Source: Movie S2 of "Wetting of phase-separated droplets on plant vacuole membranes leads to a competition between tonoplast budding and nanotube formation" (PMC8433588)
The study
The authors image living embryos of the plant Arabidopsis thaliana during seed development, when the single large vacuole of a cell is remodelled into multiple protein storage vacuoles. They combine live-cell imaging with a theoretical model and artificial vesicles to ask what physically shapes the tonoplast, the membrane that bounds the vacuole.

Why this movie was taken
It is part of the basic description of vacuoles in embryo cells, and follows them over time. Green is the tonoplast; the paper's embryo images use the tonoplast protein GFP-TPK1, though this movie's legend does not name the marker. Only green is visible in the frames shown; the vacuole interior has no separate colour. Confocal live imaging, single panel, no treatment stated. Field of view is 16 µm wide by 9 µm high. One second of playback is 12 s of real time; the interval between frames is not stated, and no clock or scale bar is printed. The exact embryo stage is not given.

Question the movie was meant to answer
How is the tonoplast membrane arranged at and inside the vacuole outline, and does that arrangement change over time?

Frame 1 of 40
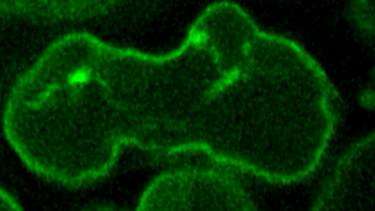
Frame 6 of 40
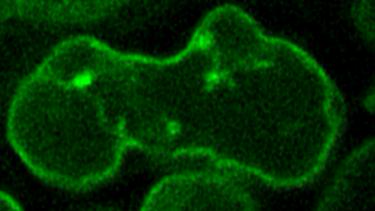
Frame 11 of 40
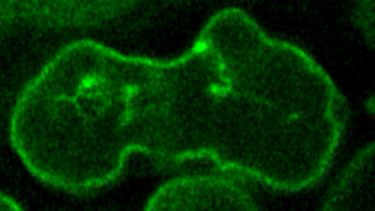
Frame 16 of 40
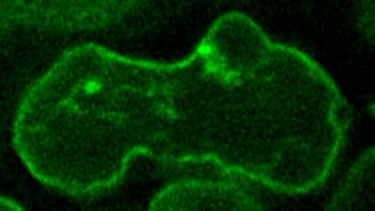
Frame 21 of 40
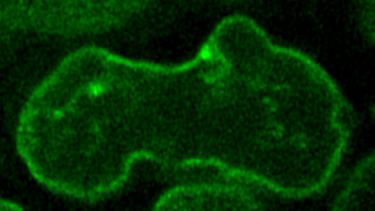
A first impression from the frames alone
Internal tonoplast lines the dome's mouth but is not seen to enter the dome. Seen: in the frames shown, mobile membrane sweeps through much of the larger lobe, the narrowed middle and the smaller lobe, and repeatedly lies along the dome's mouth (frames 7, 22, 31, 36). In frame 35 it bends into a U around the mouth. The inside of the dome, about 2.5 µm wide, stays clear of strands although a mobile piece works right beside it. Inference: an unlabelled body, such as a protein droplet wetting the tonoplast, may fill the dome, give it its rounded shape and exclude membrane. The patch at the dome base would then sit near the droplet's contact line, where tubules could gather. An empty dome that the tether cannot reach is the simpler alternative. The notes describe membrane at the mouth but not this exclusion.

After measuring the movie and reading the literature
Inner vacuole strands stay out of one bulge
In one living plant embryo cell, thin membrane strands wave about inside the vacuole and lie beside the mouth of a small rounded bulge but are not seen inside it in any of 40 frames; whether an unseen protein droplet keeps them out, or they simply do not reach into the pocket, was not tested.

The test that would decide the cause, a luminal protein channel or z-sections of this dome, does not exist for this movie. What follows is one dome, in one vacuole, in one focal plane.

An embryo vacuole on its way to becoming storage vacuoles contains restless strands of its own bounding membrane. The first reader saw that none entered a small dome on its upper edge, and suggested that a droplet of storage protein fills it.

The emptiness is real in this plane. Strands covered 0.3% of the dome's core over 40 frames, against a median of 11.8% in equal discs elsewhere. Five of 40 frames held a few pixels above threshold, 4% at most, with no recognisable strand. Compared only at equal distance from the bright patch at the dome base, the contrast looks huge, 0.2-0.35% against 37-57%. Matching distance from the wall as well shrinks it: the dome is still emptier in 8 of 8 bins, but beside walls the outside value is often only 3-18%. Nor is the dome unique: 19 of 587 other discs are as empty, as are the cap above the second patch and both lobe floors.

The lining of the mouth is one-sided. The patch side is covered in every frame, the far side in 8%. The U in frame 35 is visible but hangs about 2 µm from the dome centre, off the dome circle.

A droplet remains plausible. In the same paper neutral-red droplets fill bulges of this form, and nanotubes are marked at their interface. In polymer-filled vesicles, nanotubes roam one liquid phase and avoid the other, or adhere to the interface. But the authors cite this movie beside homogeneous young vacuoles, its green background is uninformative, and one bulge in Movie S5 outlasts its droplet. I give the droplet about 40% and plain geometry or tethering about 42%.

Two ideas were dropped on rechecking. The patch does not demonstrably slide around a rounded body, and the slow dome flattening is accompanied by an equal shift of the left lobe's apex.

None of the five other movies opened resolves moving strands beside a dome, so repetition is untested. The paper shows the general kind, tubes at droplet interfaces beside buds, but not this dome. What is left as new is modest: a count, in one living vacuole, of strands that move beside a dome and are not seen inside. Imaging tonoplast with 2S1 or neutral red in three dimensions, before and after dissolving droplets, would settle it.

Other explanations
1. Geometry or tethering, no droplet, about 42%: strands rooted at the patch point into the lobe and rarely enter a narrow walled pocket. For: low occupancy (2.9-17.5%) beside other walls in joint matching, clear left cap and lobe floors; an emptied bulge persists in Movie S5. Against: the dome is still lower in 8 of 8 bins, and the lobe beside the mouth is 14% occupied.
2. Optical sectioning, about 12%: strands enter above or below the plane. For: a single plane, with strands moving in three dimensions. Against: dome wall width and peak are steady throughout, which excludes focus loss but not this.
3. Other contents or outside shaping (solid or gel body, cytoskeleton, oil bodies), about 6%. The paper names cytoskeleton linkages and oil bodies as constraints; no test here.
4. Noise, drift or threshold artefact: rejected by registration and three thresholds.

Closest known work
Nearest: PMC8433588 (source, opened): same cells; droplet-filled buds with nanotubes at the droplet interface (Fig. 1D-F).
PMC6465328 (opened, passages): in giant vesicles with two polymer phases, nanotubes explore the whole PEG-rich phase but stay away from the dextran-rich one (complete wetting), or adhere to the interface (partial wetting). Same principle of phase-selective confinement; artificial system with known phases.
PMC11214096 (opened, passages): nanotubes roam a homogeneous vesicle, adhere to the interface after phase separation, can become double-membrane sheets.
PMC4411111 (opened, passages): mobile tonoplast bulbs and transvacuolar strands in Arabidopsis; no droplet or excluded lobe in the passages read.
LEFT AS NEW: only a time-resolved count, in one living vacuole, that strands are scarce in a dome beside which they move; cause unknown. Feeney et al. 2018 was not found by search and not read.

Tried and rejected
Green background as droplet contrast: no usable difference; Movie S5 droplets are brighter in green, possibly bleed-through, so not transferable.
Dome circle as a fixed interface: an edge only on the patch side.
Patch sliding at constant radius around a droplet, proposed in my first draft: withdrawn. The centroid was confined to a small box, and in a larger box the radius is 24-33 px in all frames, before and after frame 28.
Dome relaxation as a specific event: withdrawn, as the left lobe apex moves equally.
Patch-distance matching alone exaggerated the contrast; joint matching reduces it near walls.
Isolating the frame 35 U by segmentation failed (merged with other signal).
Repeat in S1, S3, S4, S5, S7: not testable.

